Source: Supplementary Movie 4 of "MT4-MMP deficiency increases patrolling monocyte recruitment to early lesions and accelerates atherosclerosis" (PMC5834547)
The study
The authors compare mice lacking MT4-MMP (MMP17) with wild types, and ask how this membrane-anchored protease affects monocytes and macrophages in inflamed tissue. Part of the work is intravital microscopy of venules in the cremaster muscle of anaesthetised mice.

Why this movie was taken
It is one of four conditions (wild type or MT4-MMP-null, each with control IgG or blocking antibody). Here the mouse is MT4-MMP-null and was given M1/70, an antibody that blocks αM integrin (Itgam/CD11b), before imaging. Recording was done 4 h after injection of the chemokine CCL2 to inflame the tissue. Injected labelled antibodies mark CD115 (red) and Ly6C (green); the authors count CD115-positive, Ly6C-negative cells as patrolling monocytes. Single panel, with the tissue visible behind the fluorescence. Scale bar 100 µm. The printed clock runs from 00:00 to 13:12, probably min:s, though the format is not stated.

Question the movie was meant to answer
How do labelled monocytes behave along the vessel wall in an MT4-MMP-null mouse when αM integrin is blocked?

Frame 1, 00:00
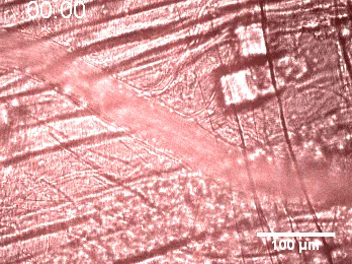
The system is an inflamed venule in the cremaster, where blood monocytes can leave the flow, adhere to the endothelium and crawl along it. The vessel, roughly 60 µm wide, runs obliquely between skeletal muscle fibres, and its two thin walls enclose a smooth, blurred lumen that suggests moving blood, although one frame cannot prove flow.

In other studies, patrolling (Ly6C-low) monocytes crawl on the endothelium using β2 integrins. αLβ2 dominates at rest, and αMβ2 contributes more during inflammation, with both binding ligands such as ICAM-1 (PMC5742122). CCL2 signals mainly through CCR2, which is more abundant on Ly6C-high monocytes, so any effect on patrolling cells may be partly indirect.

These monocytes lack MT4-MMP, a GPI-anchored surface protease. If it normally trims αM or a partner, its loss could leave more working integrin and strengthen crawling. Blocking αM with M1/70 tests whether crawling in the null mouse depends on that integrin.

Four hours after CCL2, the venule looks intact. A few small bright bodies lie at or near its wall, possibly adherent leukocytes, but none can be identified as CD115-positive or Ly6C-positive against the bright tissue. The overall tint is background, so it does not report CD115. Whether any cell is crawling needs later frames.

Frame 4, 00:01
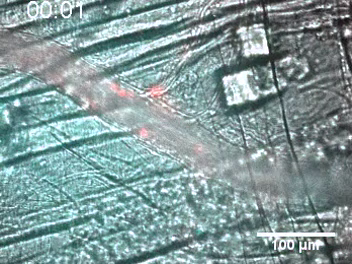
CD115-positive monocytes can now be recognised in the venule, so some are present at or near its wall despite the αM block. A row of two or three bodies lies just inside one wall, another sits by the opposite wall, and fainter ones lie farther along the vessel in both directions. They appear because the overall tint has dropped, so this is not a burst of recruitment within one clock step.

Their compact, roughly 10 µm outlines suggest cells held by the endothelium rather than carried in flow. If so, αLβ2 or α4 integrins could be holding them, or the block may be incomplete; crawling cannot be judged yet.

One CD115 signal lies just outside the wall, perhaps a monocyte in a small side vessel, an emigrated cell or a perivascular macrophage. No cell is clearly Ly6C-positive, which fits patrolling monocytes, but the broad tissue tint is background and could hide weak Ly6C.

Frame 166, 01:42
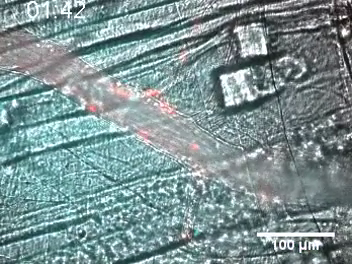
The CD115-positive monocytes stay attached to the venule for about 100 s and barely travel. The cells along both walls remain within roughly a cell length of where they were. In other studies, patrolling monocytes crawl at about 10 µm/min and would have covered some 15-20 µm, so these cells look nearly arrested. That would fit αM being needed for locomotion while αLβ2 or α4 integrins keep the cells attached, but there is no IgG comparison here.

Ly6C-positive cells behave differently: they roll. One passes along the opposite wall between about 00:26 and 00:40 at 7-8 µm/s, and another creeps past the branch side of the lumen from 01:07 to 01:26 at about 1 µm/s. Both go the same way, past the branch mouth and then past the CD115-positive row, so blood probably flows in that direction and short-lived bonds brake the cells. They may be inflammatory monocytes or neutrophils.

The CD115 signal outside the wall sits where a small side vessel joins. Neighbouring signal along the outer margin, brighter now partly through refocusing, may be perivascular macrophages.

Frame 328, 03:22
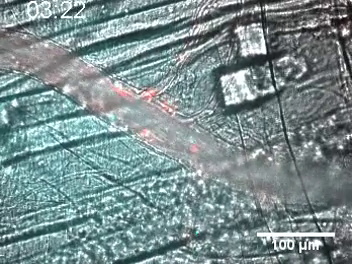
Ly6C-positive cells roll through the venule while most CD115-positive monocytes hold fast. One Ly6C-positive cell travels about 95 µm between 01:44 and 02:01, passing the CD115-positive cell over the lumen at 5-6 µm/s. A second covers about 180 µm from 02:31 to 03:21, averaging 3-4 µm/s but almost stalling for roughly 10 s twice, just before and then beside the CD115-positive cell on the opposite wall. Both move past the lumen cell toward the branch mouth's side of the vessel and on past the row, so flow runs that way. Stop-and-go travel fits bonds that repeatedly form and break, probably through selectins, without firm arrest.

The CD115-positive cells along both walls and over the lumen stay within about a cell length for another 100 s. The lumen cell is probably stuck to the upper or lower face of the venule, since an unattached cell should be swept away.

One monocyte farther along the wall opposite the side branch fades after about 02:32, but the focal plane shifts as it fades, so detachment is unproven. A CD115-positive cell appears near the branch-side wall at 03:06, lies about 13 µm farther along by 03:08 and is then gone, consistent with rolling or brief tethering. The side branch's walls now resolve, placing the outer CD115 cluster at its mouth.

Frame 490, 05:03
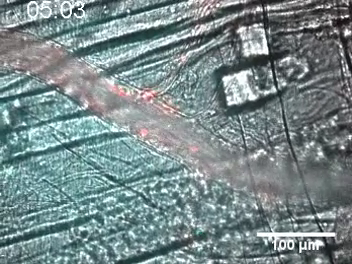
The CD115-positive monocytes still hold their places on the venule, so adhesion without sustained crawling now extends to about five minutes. In this interval the cell over the lumen and its neighbour near the wall opposite the side branch move only a few micrometres, about as much as the muscle itself shifts. In other studies a patrolling monocyte would cover roughly 50 µm in five minutes. This strengthens the near-arrest reading: other integrins probably anchor these cells, while αM may be needed to make and release the adhesions that move them forward. Without the IgG control, strong CCL2-driven arrest remains an alternative.

The Ly6C-positive cell that had paused beside the opposite-wall monocyte rolls on along that wall until about 03:38. Another Ly6C-positive cell sits in or against the side branch at 04:00, then moves about 20-25 µm toward its mouth between 04:04 and 04:07, at roughly 6 µm/s. This suggests that the branch drains into the venule.

The CD115 cells at the branch mouth also keep their positions; changes in their outlines come and go with focus, so I would not call them spreading. Another CD115 signal stays nearly fixed along the side branch, some 50-60 µm from the venule, consistent with a perivascular macrophage or an arrested monocyte. The Ly6C-positive cell outside the venule is still there, probably lodged in or beside a small vessel.

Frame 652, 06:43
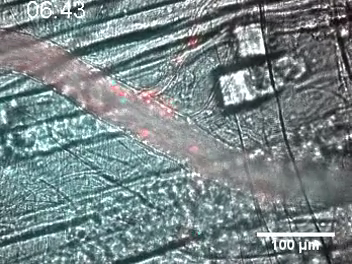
A CD115-positive cell probably shifts along or beside the small side branch toward the venule, then settles. Its signal brightens at about 05:09 and holds still until 05:22. Within about 3 s a second spot then lights up some 18 µm nearer the venule while the first fades over the next 15 s, both being visible together. This could be one cell squeezing its body forward, or two cells at different depths exchanging focus, so a travel speed would mislead. The nearer spot creeps a few micrometres more and stays 80-90 µm short of the branch mouth.

In the venule, the CD115-positive monocytes still hold their sites without sustained crawling, now for nearly seven minutes. The cell over the lumen almost fades, then returns at the same spot, so focus loss can mimic detachment; this weakens that reading for the cell lost after 02:32.

One Ly6C-positive cell rolls from beside the lumen cell at 06:25 to beside the CD115-positive row at 06:43, about 83 µm at roughly 5 µm/s, again past the branch mouth in the presumed flow direction. It lacks clear CD115, so it may be an inflammatory monocyte or neutrophil. A second, small Ly6C signal at the far end of the row has flickered at that same wall site before, so it is not a new arrival.

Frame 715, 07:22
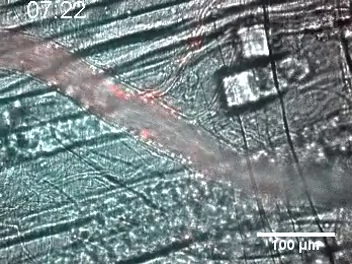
The CD115-positive monocytes remain anchored for another 40 s, with no crawling beyond the muscle's own small shift. The row by the branch mouth and the cell on the opposite wall keep their sites, so adhesion without sustained locomotion now lasts over seven minutes. Faint streaks along the lumen's axis suggest that blood is still moving, so these cells are probably resisting shear through integrins other than the blocked αM.

The cell over the lumen dims by 07:02, returns at the same spot by 07:09, then almost vanishes at 07:22 as focus shifts again; detachment is possible but unproven.

The Ly6C-positive cell that was beside the row rolls on: it is already past the row's far end at 06:45, and a faint signal continues along the venule at about 5 µm/s, so it did not arrest. The smaller Ly6C signal at the row's end flickers at one wall site, fading and reappearing at 06:51. It is only 4-5 µm wide, so it may be a fixed cell fragment or a bright speck of wall rather than a leukocyte making contact.

The CD115-positive cell that settled along the side branch has not moved farther. It and its neighbour closer to the venule follow the now sharper branch course, consistent with cells lodged in or against that vessel, though perivascular macrophages remain possible.

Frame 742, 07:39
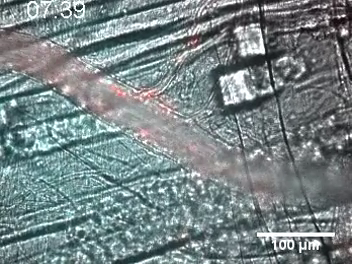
The CD115-positive cell over the lumen is still attached: its signal returns at 07:24, is sharpest at 07:28, and stays at one site on the muscle through 07:39 despite changing brightness. Its near-disappearance at 07:22 was therefore probably loss of focus, not detachment. Holding one place in a vessel with probable flow supports firm adhesion to the upper or lower endothelium, probably through αLβ2 or α4 integrins while αM is blocked.

The row by the branch mouth, the cell on the opposite wall and the CD115-positive cells along the side branch shift only with the muscle, by about 4-5 µm. A typical patrolling monocyte would advance only about 3 µm in these 17 s, so this interval alone cannot exclude crawling; the case for near-arrest rests on the preceding seven minutes.

No Ly6C-positive cell is clearly seen at the venule wall, in keeping with its earlier contacts being intermittent.

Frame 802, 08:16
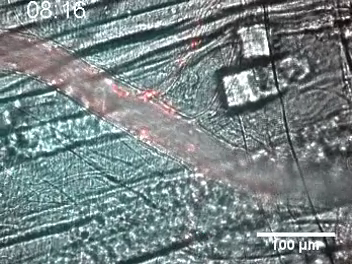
The CD115-positive monocytes stay anchored for another 37 s. The row at the branch mouth, the cell on the opposite wall and the cell over the lumen change position by no more than about 5 µm relative to the muscle, which itself shifts unevenly by a similar amount. Typical patrolling would cover only about 6 µm in this time, so the interval adds persistence rather than an independent test of crawling. The lumen cell's weakening and return at the same site again fits firm attachment with changing focus.

The two CD115-positive cells along the side branch also hold their spacing. A fainter signal farther along it may be a third cell, but no arrival is visible.

A faint Ly6C signal lies in the lumen between the row and the branch mouth at 07:41-07:43 and is then lost, consistent with a passing or briefly tethered cell. The small signal beside the lumen cell at 07:45 returns at the same place at 07:50 and 08:07, so it is probably a mismatch between the fluorescence and tissue images rather than a visitor. In the muscle well outside the venule, one spot shows faint CD115 and, around 07:58-08:03, Ly6C signal. It could be a leukocyte in a capillary, but I cannot tell whether one cell carries both markers.

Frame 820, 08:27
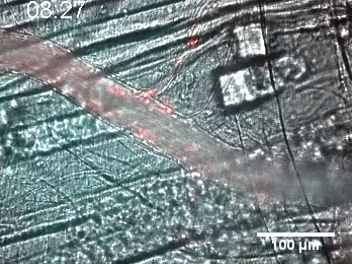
The CD115-positive monocytes stay anchored for another 11 s. The row by the branch mouth and the side-branch cells shift mainly with the muscle, while the cell on the opposite wall and the lumen cell differ from it by no more than about 5 µm. That is within focus and outline uncertainty, and typical patrolling would cover only about 2 µm, so this adds persistence rather than a new test of crawling.

The Ly6C signal at the end of the row farther from the branch mouth is not a new contact. It occupies the same wall site seen at 06:43, 06:51 and 08:07, is only 4-5 µm wide, and sits on a bright speck in the wall. A small stationary Ly6C-bearing body or imperfect overlap of the images could explain it; neither shows a leukocyte tethering here.

The sharper side-branch walls now appear to pass on either side of its CD115-positive cells, favouring cells inside or against that vessel. In the distant muscle, the CD115 and Ly6C signals sit roughly 15-20 µm apart, suggesting two cells rather than one carrying both markers.

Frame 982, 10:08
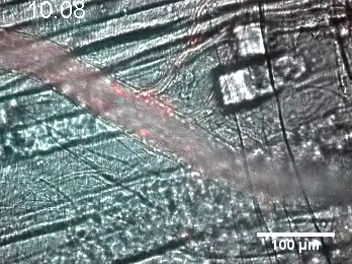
The CD115-positive monocytes on both walls hold their sites for another 101 s, long enough to test crawling again. They finish within about 5 µm of where they began, whereas typical patrolling at 10 µm/min would cover about 17 µm. The lumen cell jitters with the muscle, but its average position now creeps about 4-5 µm along the vessel, the way the rolling cells go, at 2-3 µm/min. Near-arrest under αM block thus extends to about ten minutes: other integrins probably resist shear, while the adhesion turnover needed for crawling seems weak. CCL2-driven arrest remains an alternative without the IgG comparison.

Ly6C-positive cells keep passing. A large blurred signal crosses at about 08:37 and another bright one at 08:52, each seen once, consistent with fast transit. Another rolls from near the opposite-wall cell at 08:57 to beyond it at 09:08, at 3-4 µm/s. The signal in the lumen beside the row at 10:08 has rolled there past the branch mouth since 09:55, about 70 µm at 5 µm/s. None arrests.

The lumen cell and the side-branch cell nearer the venule are faint at 10:08. Both have dimmed and recovered before, so focus loss is more likely than detachment. In the distant muscle, Ly6C signal recurs at nearly the same spot, suggesting a lodged cell.

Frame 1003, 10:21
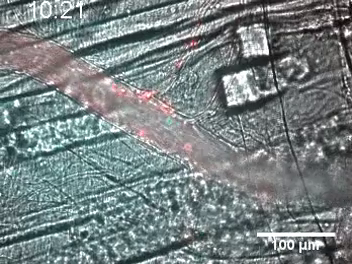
A Ly6C-positive cell now rolls along the branch side of the venule, approaching the branch mouth from the lumen cell's side. First visible at 10:15, it advances about 25 µm by 10:21, roughly 4 µm/s and more than the muscle's shift. This is far slower than free flow yet much faster than patrolling, so short-lived bonds, probably through selectins, are likely forming and breaking while blood pushes the cell. The Ly6C signal seen beside the row at 10:08 drifts the same way, farther past the row, before disappearing by 10:15. Together they support blood flowing from the lumen cell's side, past the branch mouth and then past the row. Without clear CD115, the rolling cell could be an inflammatory monocyte or a neutrophil.

The CD115-positive monocytes keep their sites, though 13 s is too short to test crawling. The lumen cell regains a ring-like surface outline, and the side-branch cell nearer the venule reappears, so focus loss rather than detachment explains their fading at 10:08.

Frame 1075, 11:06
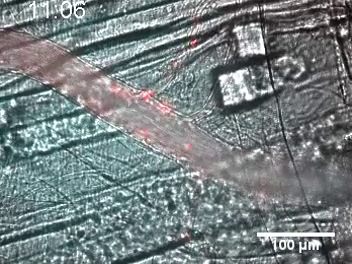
The Ly6C-positive cell keeps rolling along the venule while the CD115-positive monocytes stay put. From 10:21 it passes the branch mouth, runs along the row at 10:36 and reaches the row's far end by about 10:47, some 80 µm in 26 s, or 3 µm/s. A faint signal then continues beyond the row, so the cell probably rolled on rather than arresting. A second Ly6C-positive cell follows the same way: it comes alongside the lumen cell at 10:39 and moves about 25 µm nearer the branch mouth's level by 10:45, at roughly 4-5 µm/s, before it is lost. Steady rolling at a few micrometres per second fits short-lived, probably selectin-based bonds. None is clear in the venule at 11:06.

The CD115-positive row keeps its sites, and the opposite-wall and lumen cells differ from the muscle by only about 5 µm. Typical patrolling would cover 7-8 µm in 45 s, so this adds persistence, not a strong new test of crawling.

In the distant muscle, Ly6C signal stays at its familiar spot from 10:43, strengthening the case for a lodged cell.

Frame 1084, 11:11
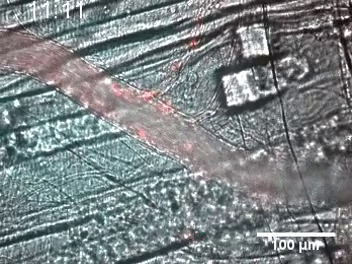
No new Ly6C-positive contact is convincing in these 5 s. The signal at 11:09 at the row's end farther from the branch mouth occupies the small wall site that has flickered repeatedly, so its absence at 11:07 and 11:11 reflects flicker rather than a cell that stayed under 4 s. The weaker signal farther along the venule in that direction could be the cell that rolled past the row from 10:15, now moving away downstream, but it is too faint to identify.

The CD115-positive monocytes remain anchored. Signals from the opposite-wall and lumen cells differ from the muscle's motion by roughly 5-8 µm, but much of this arises within a second and follows no steady course, too fast for crawling. Muscle movement, perhaps with a lag between the fluorescence and tissue images, plus refocusing would explain it. Shifts of this size are therefore uninformative over short intervals; the near-arrest reading depends on the cells' persistence over eleven minutes.

In the distant muscle, the lodged Ly6C-positive cell dims at its usual spot, without visible departure.

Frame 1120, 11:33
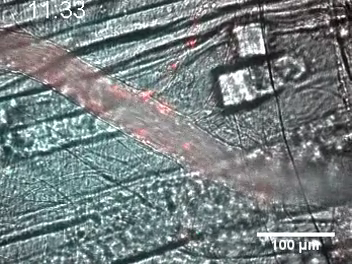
A Ly6C-positive cell passes through the venule without visibly stopping. At 11:19 its signal is a streak about 25 µm long, lying roughly along the vessel between the CD115-positive row and the opposite wall, and it is absent at 11:15 and 11:22. A leukocyte is nearer 10 µm across, so the streak probably records travel during the exposure. With images about 0.6 s apart, that implies at least 25 µm/s, and far more if the exposure was short. This cell was therefore probably flowing freely or only skimming the endothelium, unlike the compact rolling cells seen earlier, and it supports continuing flow.

The CD115-positive monocytes stay anchored as it passes. The row, opposite-wall, lumen and side-branch cells shift with the muscle to within about 3 µm; patrolling would cover only about 4 µm in 22 s, so this adds resistance to flow rather than a test of crawling.

In the distant muscle, Ly6C signal returns at its usual spot, so its earlier dimming was not departure.

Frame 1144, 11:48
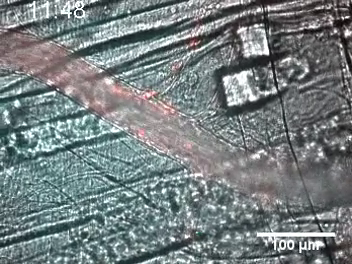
The CD115-positive monocytes stay anchored for another 15 s, with no new arrest, release or directed crawling. The row by the branch mouth and the side-branch cells move with the muscle's shift of about 4 µm, and the opposite-wall and lumen cells differ from it by only 2-3 µm. Typical patrolling would cover about the same 2-3 µm, so this interval adds persistence under αM block rather than a test of locomotion. The opposite-wall cell ends more compact and the side-branch cell nearer the venule looks more ring-like, but similar outline changes have come and gone with focus, so I would not read them as rounding up.

No Ly6C-positive cell is clearly seen in the venule, in keeping with contacts that are sporadic and leave no firmly adherent cell behind. In the distant muscle, the Ly6C-positive cell keeps its usual spot beside the CD115 signal, again fitting a lodged cell.

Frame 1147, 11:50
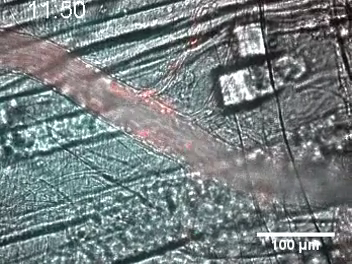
The CD115-positive monocytes show no convincing crawling or release in these 2 s; the muscle moves beneath them instead. The tissue shifts by about 4-5 µm, while the lumen cell, much of the row by the branch mouth and the farther side-branch cell barely move. A mismatch shared by several separate cells fits muscle movement with a lag between the fluorescence and tissue images, as suspected at 11:11.

The opposite-wall cell's signal broadens and sits about 8 µm from its earlier place relative to the tissue. Patrolling would cover only about 0.3 µm, so this is not crawling. The CD115 signal at the branch mouth is displaced along the vessel by a similar amount, so the offset belongs to the shared image lag and gives no evidence that this cell is peeling from the wall.

The side-branch cell nearer the venule fades to a faint strip, but it has recovered from similar dimming before, so loss of focus is more likely than departure. No Ly6C-positive cell is clear in the venule, and the lodged one in the distant muscle dims again.

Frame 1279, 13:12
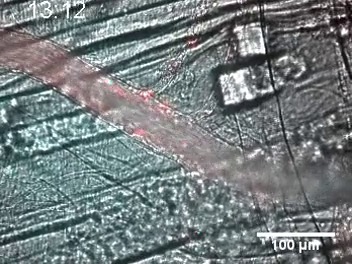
The CD115-positive monocytes end the recording still anchored. Over these 82 s a typical patrolling cell would cover about 14 µm. With the muscle's jitter averaged out, the branch-mouth and opposite-wall cells stay within about 2 µm, while the lumen cell creeps about 4 µm in the flow direction. The opposite-wall cell is back against its wall, so its offset at 11:50 was not detachment, and the side-branch cell nearer the venule is again detectable.

One bright Ly6C-positive cell can be followed along the whole visible venule. It enters beyond the lumen cell at about 12:07, passes near the branch-side wall at 12:18, has gone beyond the branch mouth and row by 12:29, and nears the far edge of view at 12:44. It slows from roughly 17 µm/s to 6-7 µm/s, as if flow first carries it and bonds then brake it into rolling. Another Ly6C-positive cell appears beside the row at 12:38. The small signal at 13:12 is at the familiar flickering wall site, so it is not a new contact. The lodged cell reappears in the distant muscle.

Over 13 minutes, αM-blocked, MT4-MMP-null monocytes stay attached with little crawling, probably through other integrins. Only the IgG comparison can show whether the block causes this.

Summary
In this inflamed venule, blood keeps flowing while leukocytes bind the endothelium with bonds of different lifetimes. CD115-positive monocytes are already present when the signal becomes readable at 00:01, at both walls, over the lumen and around a side-branch mouth. Most keep their sites to 13:12 despite αM block, probably held by αLβ2 or α4 integrins.

A few creep. The lumen cell hardly moves from about 01:00 to 08:00, then covers roughly 10 µm by 13:12, about 2 µm/min. The side-branch cell nearer the venule drifts about 17 µm toward the branch mouth over the whole movie. Patrolling monocytes in other studies crawl at about 8-12 µm/min in microvessels (PMC5742122). Farther along the branch, a CD115 signal jumps about 18 µm nearer the venule at 05:23, by a cell squeezing forward or a change of focus, then stays.

Ly6C-positive cells roll throughout (for example 01:44-02:01, 02:31-03:38, 06:25-06:45, 10:15-10:47, 12:07-12:44), mostly at 1-8 µm/s, and all go the same way: from the lumen cell's side, past the branch mouth, then past the row. That gives the flow direction. A streak at 11:19 suggests free flow. No passing Ly6C-positive cell visibly arrests in the venule.

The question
The movie answers this partly. In this MT4-MMP-null mouse under αM block, most CD115-positive monocytes stay attached with little crawling; locomotion is not abolished, since the lumen cell and one side-branch cell creep slowly.

The companion movies, one vessel each, set limits. In the wild type with IgG, one CD115-positive cell crawls about 45 µm in six minutes, though another barely moves. In the wild type with αM block, the single clear cell stays within a few micrometres for eight minutes. In the null with IgG, two cells move only about 10-20 µm in nine minutes, so slow movement in the null is not unique to the block. A review reports that MT4-MMP cleaves αM on crawling monocytes, causing detachment (PMC6359745), which predicts αM-dependent gain in the null. These examples fit αM supporting crawling more than attachment, but cannot show that blockade caused the slow movement here; that needs counts and speeds from many vessels. Focus changes, tissue motion and background that could hide weak Ly6C limit tracking and subset identification.

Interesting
1. The lumen cell creeps with the flow, about 10 µm, nearly all after 08:00. Residual integrin-driven crawling or slow slippage under shear as adhesions weaken are both possible; the movement is fairly clear, its cause is not. Track it against stationary wall landmarks, vary flow briefly, and add αL or α4 blockade.

2. CD115-positive cells persist around the branch mouth, and one side-branch cell nears it. A Ly6C-positive cell moves down the branch toward the mouth at 04:04-04:07, so the branch probably drains into the venule. Disturbed flow where the streams meet, or locally high ICAM-1, could retain monocytes, or some could be perivascular macrophages. The clustering is clear, its cause and the cells' position are not. Image in three dimensions with an endothelial label, stain ICAM-1, and survey many junctions.

3. A rolling Ly6C-positive cell almost stalls twice, for about 10 s each, just before and beside the opposite-wall CD115-positive monocyte (02:51-03:12), then rolls on. The adherent monocyte, or locally high P-selectin, may brake passing cells; chance is plausible with one event. Map rolling speed against distance from adherent monocytes, add Ly6G to identify neutrophils, and block P-selectin or PSGL-1.

